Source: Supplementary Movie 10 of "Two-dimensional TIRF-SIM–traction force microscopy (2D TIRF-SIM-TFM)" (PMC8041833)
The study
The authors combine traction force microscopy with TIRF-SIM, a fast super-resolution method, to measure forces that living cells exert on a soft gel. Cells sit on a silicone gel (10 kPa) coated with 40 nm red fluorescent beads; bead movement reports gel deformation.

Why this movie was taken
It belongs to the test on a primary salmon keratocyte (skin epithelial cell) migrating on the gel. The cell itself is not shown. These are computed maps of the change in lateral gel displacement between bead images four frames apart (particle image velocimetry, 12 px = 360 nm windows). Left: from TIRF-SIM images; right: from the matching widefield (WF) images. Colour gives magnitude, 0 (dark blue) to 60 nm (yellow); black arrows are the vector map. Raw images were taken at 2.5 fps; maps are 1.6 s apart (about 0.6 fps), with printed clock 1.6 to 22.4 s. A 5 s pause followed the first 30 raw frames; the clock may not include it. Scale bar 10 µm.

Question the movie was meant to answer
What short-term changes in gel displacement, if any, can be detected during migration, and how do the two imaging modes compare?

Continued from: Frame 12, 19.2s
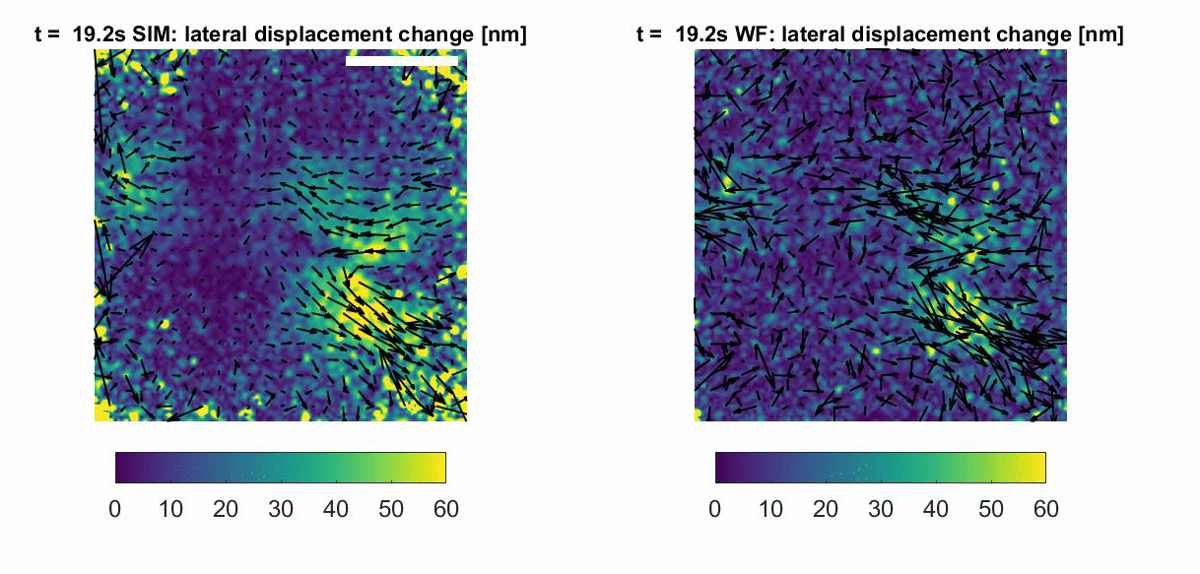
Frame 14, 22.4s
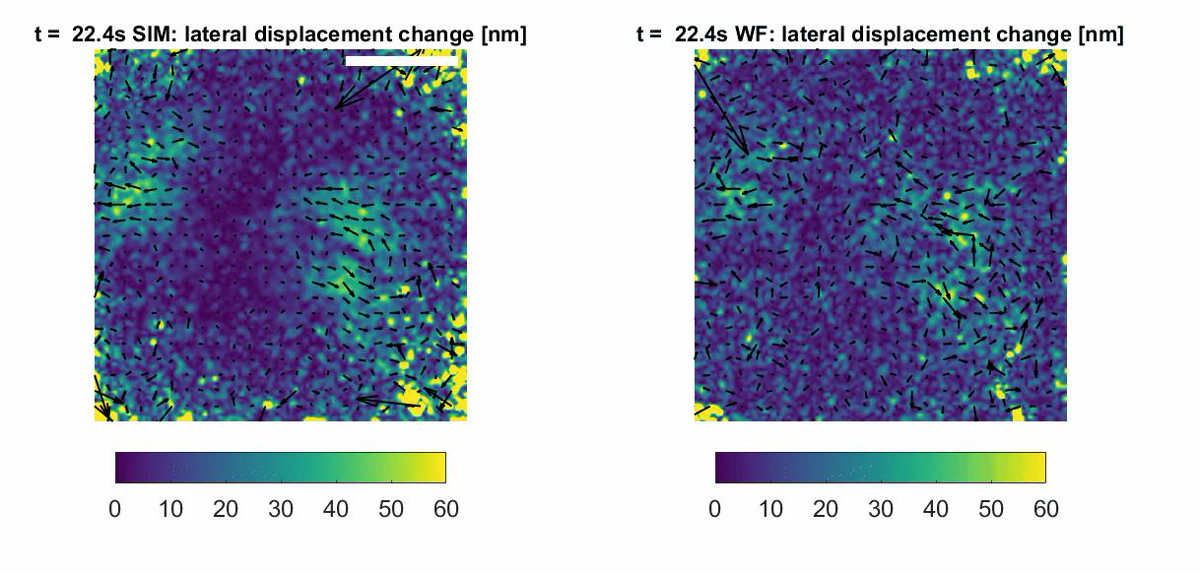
The right presumed flank has calmed after its release-like burst. The gel behind its pull still moves outward, down-right, but the shift has fallen from 60 nm or more to about 40–50 nm, then 30–45 nm. Gel ahead keeps moving inward, up-left, at 30–45 nm. Without a rebound, the released load has not been restored; rear adhesions are probably still slipping or releasing more slowly.

On the left, outward motion was weak at 20.8 s, then returned at 30–45 nm beneath a weaker inward zone, so the flanks remain uneven. WF supports the four-part pattern; its shorter arrows are probably rescaled.

Both right-hand zones have shifted up by roughly 2–3 µm in 3.2 s. The companion recording of the same cell confirms that it crawls toward the top of the field, but at only about 0.12 µm/s, or some 0.3–0.4 µm in this time. A fixed traction pattern carried by the cell is therefore not enough: loading and release probably also step forward beneath the flank, from one group of adhesions to the next. Across the movie, brief gel changes of tens of nanometres are detectable. WF catches the strong ones, while SIM resolves their direction and weaker surroundings more clearly.

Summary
A keratocyte generally crawls by actin-driven protrusion, while myosin tension pulls on the substrate through adhesions, mostly at its lateral rear edges. These maps show changes in gel deformation, not total traction. From 1.6 s, two sites about 20 µm apart moved toward each other by tens of nanometres per map around a nearly still centre. They lie beneath the two flanks of the same cell in the companion recording. Behind these pulls the gel moved outward: strongly on the right at 3.2 s, at or above 60 nm and without rebound, and weakly on the left at 3.2 and 9.6–11.2 s. At 12.8 s all four zones were large, but this map spans the 5 s pause, and its 100–120 nm inward peaks match the earlier pace. The pattern continued within ordinary intervals, strongest on the right at 16.0 s and more even at 17.6 s. A release-like burst followed at 19.2 s on the right, calming by 22.4 s. Probably, adhesions ahead loaded while rear ones slipped, as the cell advanced upward at about 0.12 µm/s.

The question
The movie answers partly. Short-term changes are clearly detectable: coherent shifts of roughly 20–60 nm or more within 1.6 s, seen by both modes at 3.2, 16.0 and 19.2 s. The 12.8 s map is strongest but covers about 6.6 s. SIM shows aligned vectors, quiet gaps and weaker surroundings at 1.6, 6.4 and 22.4 s, where WF vectors are mostly scattered. When motion is large, as at 12.8 s, WF recovers nearly the same pattern. The WF weakness is one of fine scale: when the companion beads are averaged over windows of about 5 µm, the two modes typically agree within about 2 nm. SIM has worse errors at margins and corners. Common shifts of up to about 10 nm, at 3.2, 8.0, 14.4 and 16.0 s, are probably stage drift and bias apparent directions and left–right differences. Without a no-cell control, absolute traction or labelled adhesions, the maps cannot assign changes to adhesions or give a formal detection limit.

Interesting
First, the right outward zone shifted upward by about 6–7 µm between 12.8 and 22.4 s, the left one by only about 2 µm. In that time the cell body advanced about 1 µm and its right rear edge just under 2 µm. The right rear does advance more than the left, and the cell's long axis turns by about 3°, as in a slight turn, but this is too little to carry the zone that far. Release probably steps forward through successive adhesions. I am fairly sure of the mismatch, unsure of the cause. Imaging labelled adhesions alongside the maps would test this.

Second, right-side outward bursts at 3.2 and 19.2 s did not visibly rebound, suggesting collective rear slip or detachment. Confidence is moderate for lasting change, low for mechanism. Imaging labelled vinculin, with total displacement against a cell-free reference, would separate slip from detachment.

Third, the flanks kept the same loading-and-release pattern but differed in strength, most clearly at 3.2, 16.0 and 19.2 s, when the right side surged. The apparent switch to the left at 8.0 s was largely drift, so there is no evidence of alternation. Adhesion turnover may be local while contraction is shared. Confidence is low from so few events. Longer drift-corrected recordings with cross-correlation, with and without myosin inhibition, could test for coupling.

